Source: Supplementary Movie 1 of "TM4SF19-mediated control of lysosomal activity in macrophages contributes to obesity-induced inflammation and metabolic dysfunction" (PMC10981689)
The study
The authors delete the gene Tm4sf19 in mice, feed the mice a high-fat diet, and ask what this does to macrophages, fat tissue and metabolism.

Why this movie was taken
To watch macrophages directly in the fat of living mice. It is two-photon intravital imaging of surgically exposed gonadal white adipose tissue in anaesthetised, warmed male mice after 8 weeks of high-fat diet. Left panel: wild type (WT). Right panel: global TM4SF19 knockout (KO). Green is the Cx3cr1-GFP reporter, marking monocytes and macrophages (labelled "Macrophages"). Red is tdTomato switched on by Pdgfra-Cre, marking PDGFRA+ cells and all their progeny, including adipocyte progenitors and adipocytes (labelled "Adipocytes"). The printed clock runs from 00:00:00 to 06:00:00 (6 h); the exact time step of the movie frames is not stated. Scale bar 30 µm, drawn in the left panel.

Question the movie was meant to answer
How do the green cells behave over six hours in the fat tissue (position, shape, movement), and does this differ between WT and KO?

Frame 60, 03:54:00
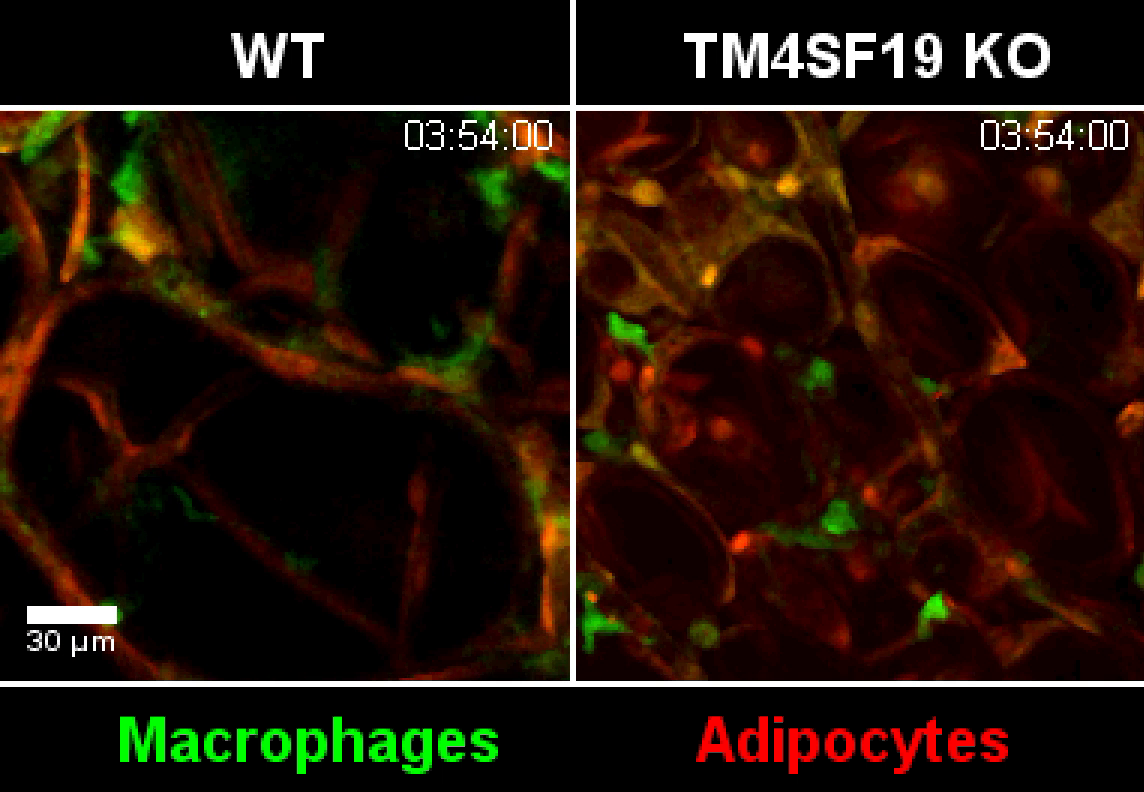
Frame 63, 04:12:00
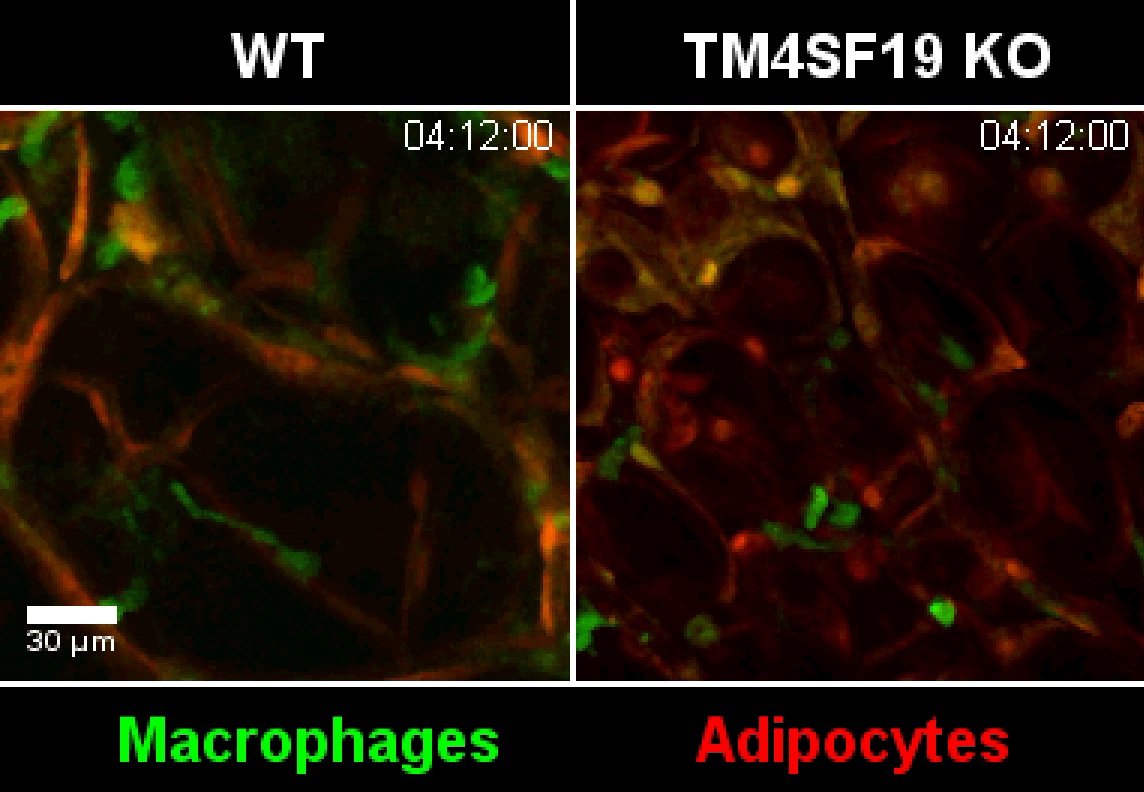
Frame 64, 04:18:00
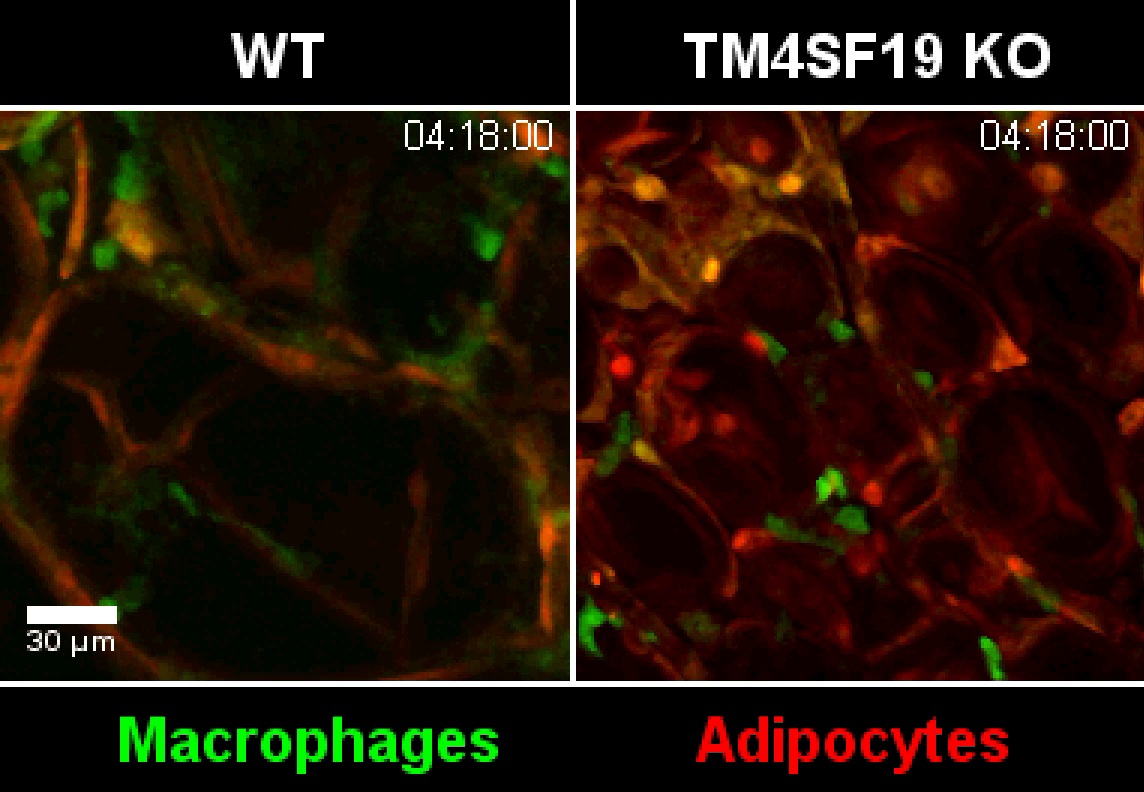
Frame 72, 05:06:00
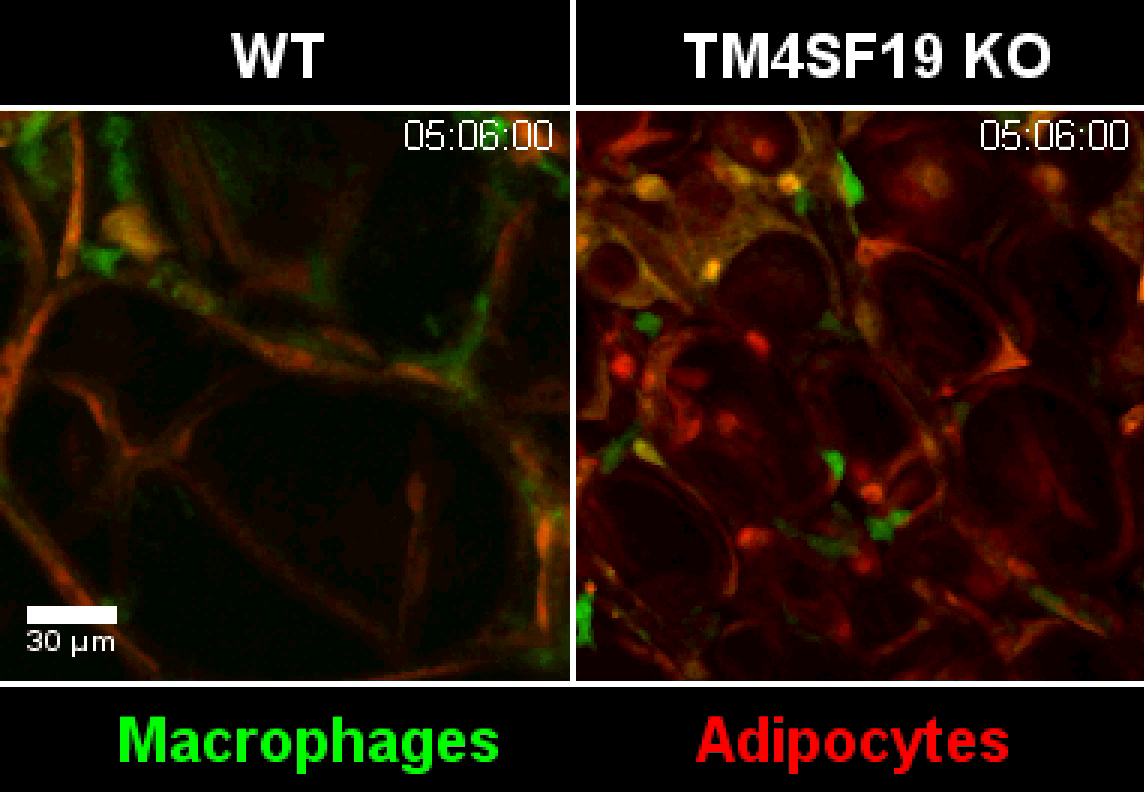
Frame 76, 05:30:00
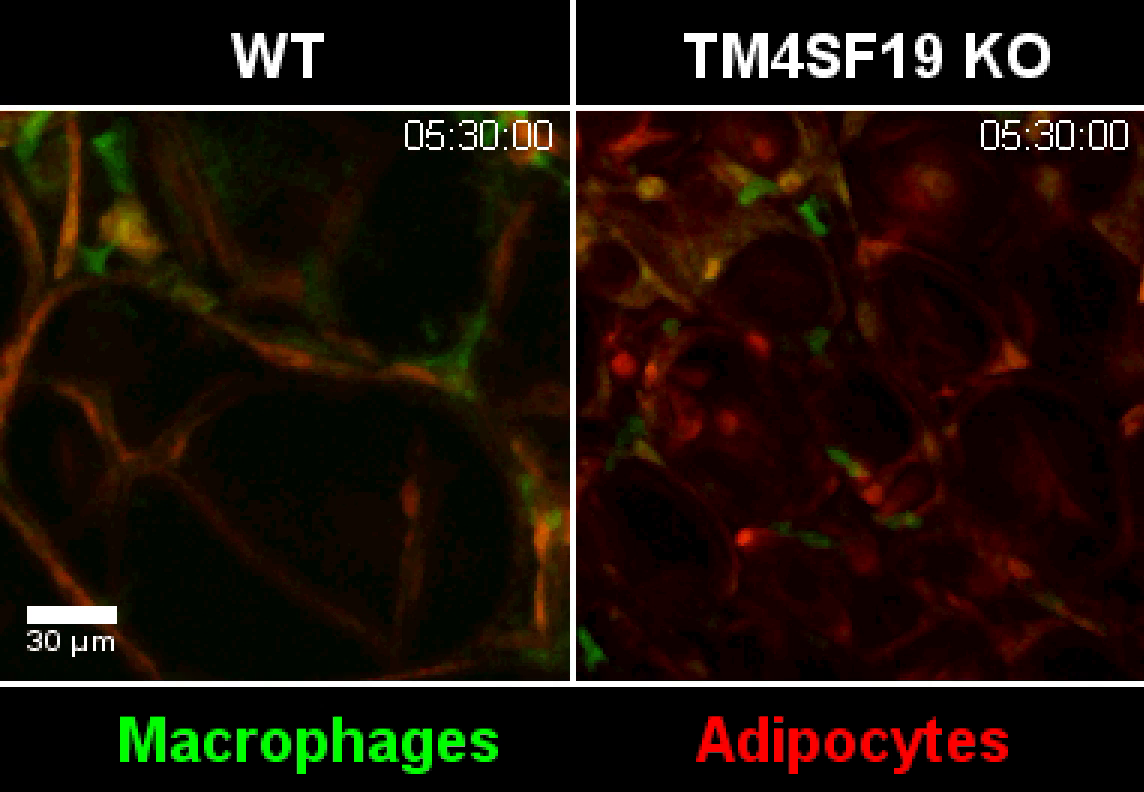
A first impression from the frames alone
Two KO macrophages or monocytes use the same inter-adipocyte corridor in the same direction, one after the other. Seen: after 03:30 a streamlined GFP cell squeezes through this gap (frames 57-58) and reaches the junction by 03:54 (frame 60). It is lost toward the field edge by 04:06. At 04:18 another GFP cell starts at the same end of the gap, beside a tdTomato-bright body. It stretches through the gap at 04:24, reaches the same junction by 04:36 and stays near there to about 05:30. The notes treat these as separate crawls and never link them. Inference: the gap may be a preferred stromal path (a matrix fibre, capillary or chemokine track), or the first cell may leave a guiding trail. If cells follow fixed paths, the number of paths in a field would strongly affect how much travel is seen. Two passages could also be chance, because the geometry leaves few open gaps.

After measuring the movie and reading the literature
Two immune cells use one gap between adipocytes
In the fat of a living mouse, two bright immune cells slid through the same narrow slit between fat cells about 48 minutes apart, most likely because it is a short, nearly straight opening, though two passages cannot show why.

Immune cells in fat must move through thin spaces between large round adipocytes. In one KO field, two GFP-positive cells cross the same slit in the same direction, 2 of 2 crossings seen. What causes this cannot be tested here: the movie has no depth, vessel or collagen information.

The first cell stretches to about 24 by 7 µm, crosses at up to 5.0 µm/min, reaches the stromal junction and leaves at the left edge. The gap is empty for four frames. At 04:18 a second cell appears beside the red body at the same end, crosses at about 3 µm/min, settles at the junction and later drifts partly back. After drift correction the paths lie 1.5 µm apart on average. The second cell first appears exactly when the view is repositioned, so its arrival is unrecorded; it may be the first cell's former neighbour.

The likeliest reason for the shared path is tissue shape, at about 65%. With adipocytes drawn by hand as obstacles, the slit gives a 58 µm route, close to the straight line of 55 µm, and closing it nearly doubles the journey. The slit is about one cell wide. In WT, one object, probably one cell, ran along the same adipocyte edge four times in both directions. That shows that lanes are reused without the KO, but by one cell and not by a follower.

Several measurements weaken this reading. When the outlines are varied, the shortest route uses the gap in 141 of 200 maps, so shape favours the slit without forcing it. The modelled path lies 4.2 µm from cell 1. Other GFP bodies at the entrance go upward or stay there without crossing. The shared direction has a chance of one half.

A trail left by the first cell has mixed support. No GFP residue remains, and the second cell is not faster. The dark gap was unchanged at two of three positions, but at the third it widened from 11 to 16 pixels after the first cell; without a noise estimate I cannot call that real. A small vessel, fibre or chemokine source also remains possible.

The paper reports speed, displacement and meandering; its migration plots start all tracks at one origin, which hides shared paths. Movement along the path of least resistance is established for leukocytes, and leader/follower effects are known in channels and capillaries. What remains is one example in living fat, too few events to show a preferred track. Movie 2 cannot test it.

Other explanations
1) Capillary or perivascular track, with a crawling monocyte in or beside a vessel (about 15%). For: streamlined cell of 73x20 px = 24x7 µm at f57, 3-5 µm/min. Against: no tube resolved; cell 1 branches at f59. No vessel dye, untested. 2) Matrix fibre or chemokine track (about 12%; could coexist with geometry). For: shared direction. Against: cell 2 stops and partly returns; another body at the entrance does not enter. Untested. 3) First cell leaves a trail or opens the path (about 8%). Mixed result: the dark gap measured from the red profile does not widen at x=110 (9, 9, then 9, 9, 7 px) or x=120 (8, 6, then 7, 6, 6), but at x=130 it goes from 11, 11 before cell 1 to 16 between the cells and 14, 15 after; a synthetic 6 px widening was recovered (6 to 12). So widening appears at 1 of 3 positions, about 1-2 µm, with no noise estimate and, for the later values, after a refocus. No GFP residue; cell 2 is slower at peak, though 6-min steps blur this. Identity: cell 2 could be the companion body at (247,209) in f62, 17 µm from cell 2 at f64, or less likely cell 1 returning.

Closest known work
Nearest: PMC12307229 (passages opened): leukocytes follow the path of least resistance among pre-existing pores. Same principle; the setting differs. What is left as new is only an example in living fat, n=2 passages. PMC12140350 (passages opened): in deformable channels pioneer neutrophils are slow and trailing cells faster; here the second cell had the lower peak speed. PMC7220926 (passages opened): pairs of neutrophils take alternate capillary branches in 72% of cases, the opposite tendency. PMC9038224 (abstract passage only): neutrophils do not follow predetermined tissue paths, a partial contrast. PMC3372513 (passages opened): macrophages and collagen imaged in visceral fat, with no migration paths in the passages read. A limited search found no map of path reuse by macrophages in fat.

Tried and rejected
Whole-crop phase correlation returned zero because of static borders; replaced by band-passed tissue-only registration with a synthetic-shift control. Residual-green trail test: nothing, while the same measure sees both cells. Gap-width test: 1 of 3 positions wider after cell 1, inconclusive. Jittered outlines: 141 of 200, so my earlier wording 'the only short opening' and 80% were too strong and have been withdrawn. Randomised tracks: not run, n=2 is too few. Movie 2 as a replicate: unsuitable.

